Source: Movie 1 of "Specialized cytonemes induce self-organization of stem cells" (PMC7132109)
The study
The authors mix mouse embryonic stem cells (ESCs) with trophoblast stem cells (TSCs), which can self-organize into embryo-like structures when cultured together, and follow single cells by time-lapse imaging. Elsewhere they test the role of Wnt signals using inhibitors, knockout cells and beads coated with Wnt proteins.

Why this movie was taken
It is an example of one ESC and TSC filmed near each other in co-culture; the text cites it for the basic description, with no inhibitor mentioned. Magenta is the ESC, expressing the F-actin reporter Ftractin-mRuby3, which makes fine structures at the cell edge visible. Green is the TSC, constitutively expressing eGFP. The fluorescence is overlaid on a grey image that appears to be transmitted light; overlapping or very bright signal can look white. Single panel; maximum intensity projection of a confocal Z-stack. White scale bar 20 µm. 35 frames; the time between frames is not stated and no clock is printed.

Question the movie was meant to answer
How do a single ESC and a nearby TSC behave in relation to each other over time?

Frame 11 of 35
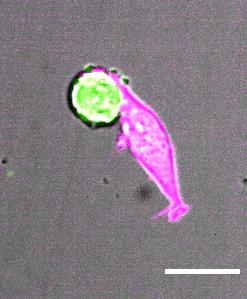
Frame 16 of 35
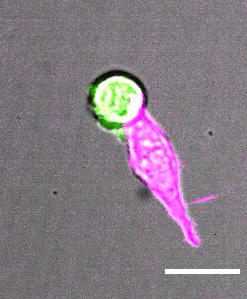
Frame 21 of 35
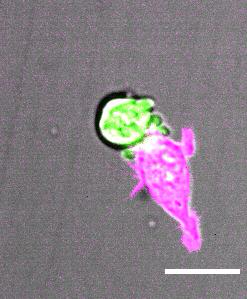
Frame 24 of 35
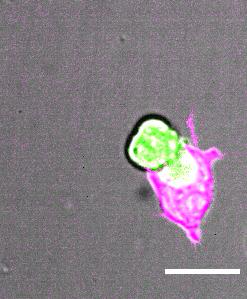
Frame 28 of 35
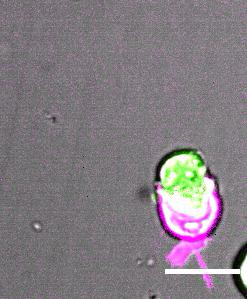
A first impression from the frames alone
The TSC may push in with one large lobe, becoming bilobed across the ESC rim. Seen: the rounded zone within the ESC grows while the exposed TSC stays fairly round. In frames 24-27 the eGFP cell has two parts, with a narrowing or dividing line at the rim, clearest in frame 26. TSC blebs cluster beside the contact from frame 17. Inference: instead of being passively swallowed, a contractile TSC could drive a stable bleb into or under the ESC. In entosis it is the inner cell whose actomyosin drives invasion. This would reverse the notes' ESC-pulls reading for this phase. TSC cytokinesis is another explanation for two lobes.

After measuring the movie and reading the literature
A trophoblast cell squeezes partly into an embryonic cell
In one filmed pair, a round trophoblast stem cell became elongated as part of it came to lie within the outline of a neighbouring embryonic stem cell, but the movie cannot say whether it pushed in, was pulled in, or lay above or below.

What cannot be tested comes first: no TSC force reporter, DNA label, partner-specific inhibition or full z-stack exists, so who drives this event, and whether the TSC is truly enclosed, stay open. The evidence is one filmed pair (1 of 1 reactive movie).

When an embryonic stem cell (ESC) draws a round trophoblast stem cell (TSC) to its side, the TSC here does not keep a round silhouette. A bright-green zone beyond the contact, absent in frames 13-17, grows to about 49 um2 by frame 23 at every threshold tried, with a dip in frame 21. The exposed body keeps its outline, and the combined shape lengthens from about 13 to 20-22 um. Before frame 23 saturation prevents proof that the zone is eGFP.

Three parts of the first reading are weaker. The waist in frame 24 nearly vanishes at a low threshold (9.9 against 10.3 um) and is clear only at high ones, where a dark optical edge contributes. The frame 26 line is mostly that kind of edge; eGFP crosses it. TSC blebs are larger before contact and do not reliably face it; the unpaired TSC of movie 2 blebs too.

On a fixed axis, frames 17-23, the TSC rear moves about 11 um and the inner tip about 20 um inward, while the ESC rear stays put and its front does not advance. So early entry is not the ESC rim climbing over its partner. But an anchored ESC hauling the TSC gives the same motion, and the TSC was already travelling. ESC processes flank the TSC in 25-26. With three z-positions projected, and magenta over the zone still near saturation, overlap without entry remains possible.

Division is unlikely: the movie 2 division shows smooth rounding and a split within about two frames, absent here.

The paper describes pairing initiated by ESCs. Its Fig. 1C control at 7 h shows a similar partly internal, waisted TSC, unremarked; Fig. 1A to 70 min and the inhibitor series do not. Fig. S1 has no pair images. The nearest paper opened reports host blastomeres taking up TSCs through an actin cup; entotic cells bleb as they invade, and ESCs enter mesenchymal cells. What is left as new is the same kind of entry into a cultured ESC.

Verdict: probable partial cell-in-cell entry with deformation, in one pair and perhaps one published still series. TSC pushing is allowed, not supported.

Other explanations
1. TSC-driven entosis-like lobe: about 18%. For: inward tip movement with a near-constant exposed outline; blebbing TSC; blebbing marks the invading cell in MCF10A entosis. Against: blebs are larger before contact, decline, and are not aimed at the contact; the published drive is a rear actin cup; no TSC force reporter here.
2. TSC over or under the ESC, no true entry: about 27%. For: three z-positions, projected; magenta over the zone stays near saturation in mean level. Against: green overtakes magenta locally in 23-26 and the ESC ends as a magenta crescent around the zone, suggestive only.
3. TSC cytokinesis: about 4%. Control in movie 2: the TSC becomes smooth and round (39-40) and splits within about 2 frames into two near-equal separated parts, 198 to 262 um2. Here blebbing continues, growth takes about 6 frames, no separation follows. DNA unlabelled.
4. Display artefact alone: about 1% for 23-27, higher for 18-22.
Fusion unlikely: eGFP stays bounded in the ESC in 23-27.

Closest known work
Nearest: PMC13681403 (opened, passages): host 8-cell blastomeres internalise donor TSCs by membrane invagination with a host F-actin cup, suppressed by ROCK inhibitors. Same guest cell type; the host is a blastomere and the reading is host-driven. Left as new: the same kind of entry into a single cultured ESC, with the TSC elongating across the rim.
PMC7132109 (source, opened): Fig. 1C shows a similar shape, not described or measured.
PMC4091095 (opened): MCF10A entosis; invading cell blebs and makes a rear actin cup via LPAR2, G12/13, mDia1. Different cells; drive at the rear, not a front lobe.
PMC5101832 (opened, passages): mouse ESCs enter mesenchymal stem cells by entosis; Rock knock-down in ESCs inhibits, Rock1 knock-down in MSCs enhances. The ESC is guest there, host here.
PMC8449058 (opened, passages): follow-up protocol; scores pairing by distance, mentions cells that pair "or uptake" the Wnt source; no shape analysis seen.
PMC12524069 (abstract only): ROCK contractility and stiffness of the inner cell in entosis.

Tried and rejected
Bleb polarity toward the contact: variable, similar before contact. Frame 26 line as a septum: eGFP stays high across it. Robust waist: depends on threshold. Mean magenta loss over the zone: too small under clipping to use. Area gain as a sign of division: movie 2 division 1.3-fold, here about 1.4-fold, not discriminating. Threshold areas after frame 27: discarded, because rounding makes ESC transmitted light saturate green.

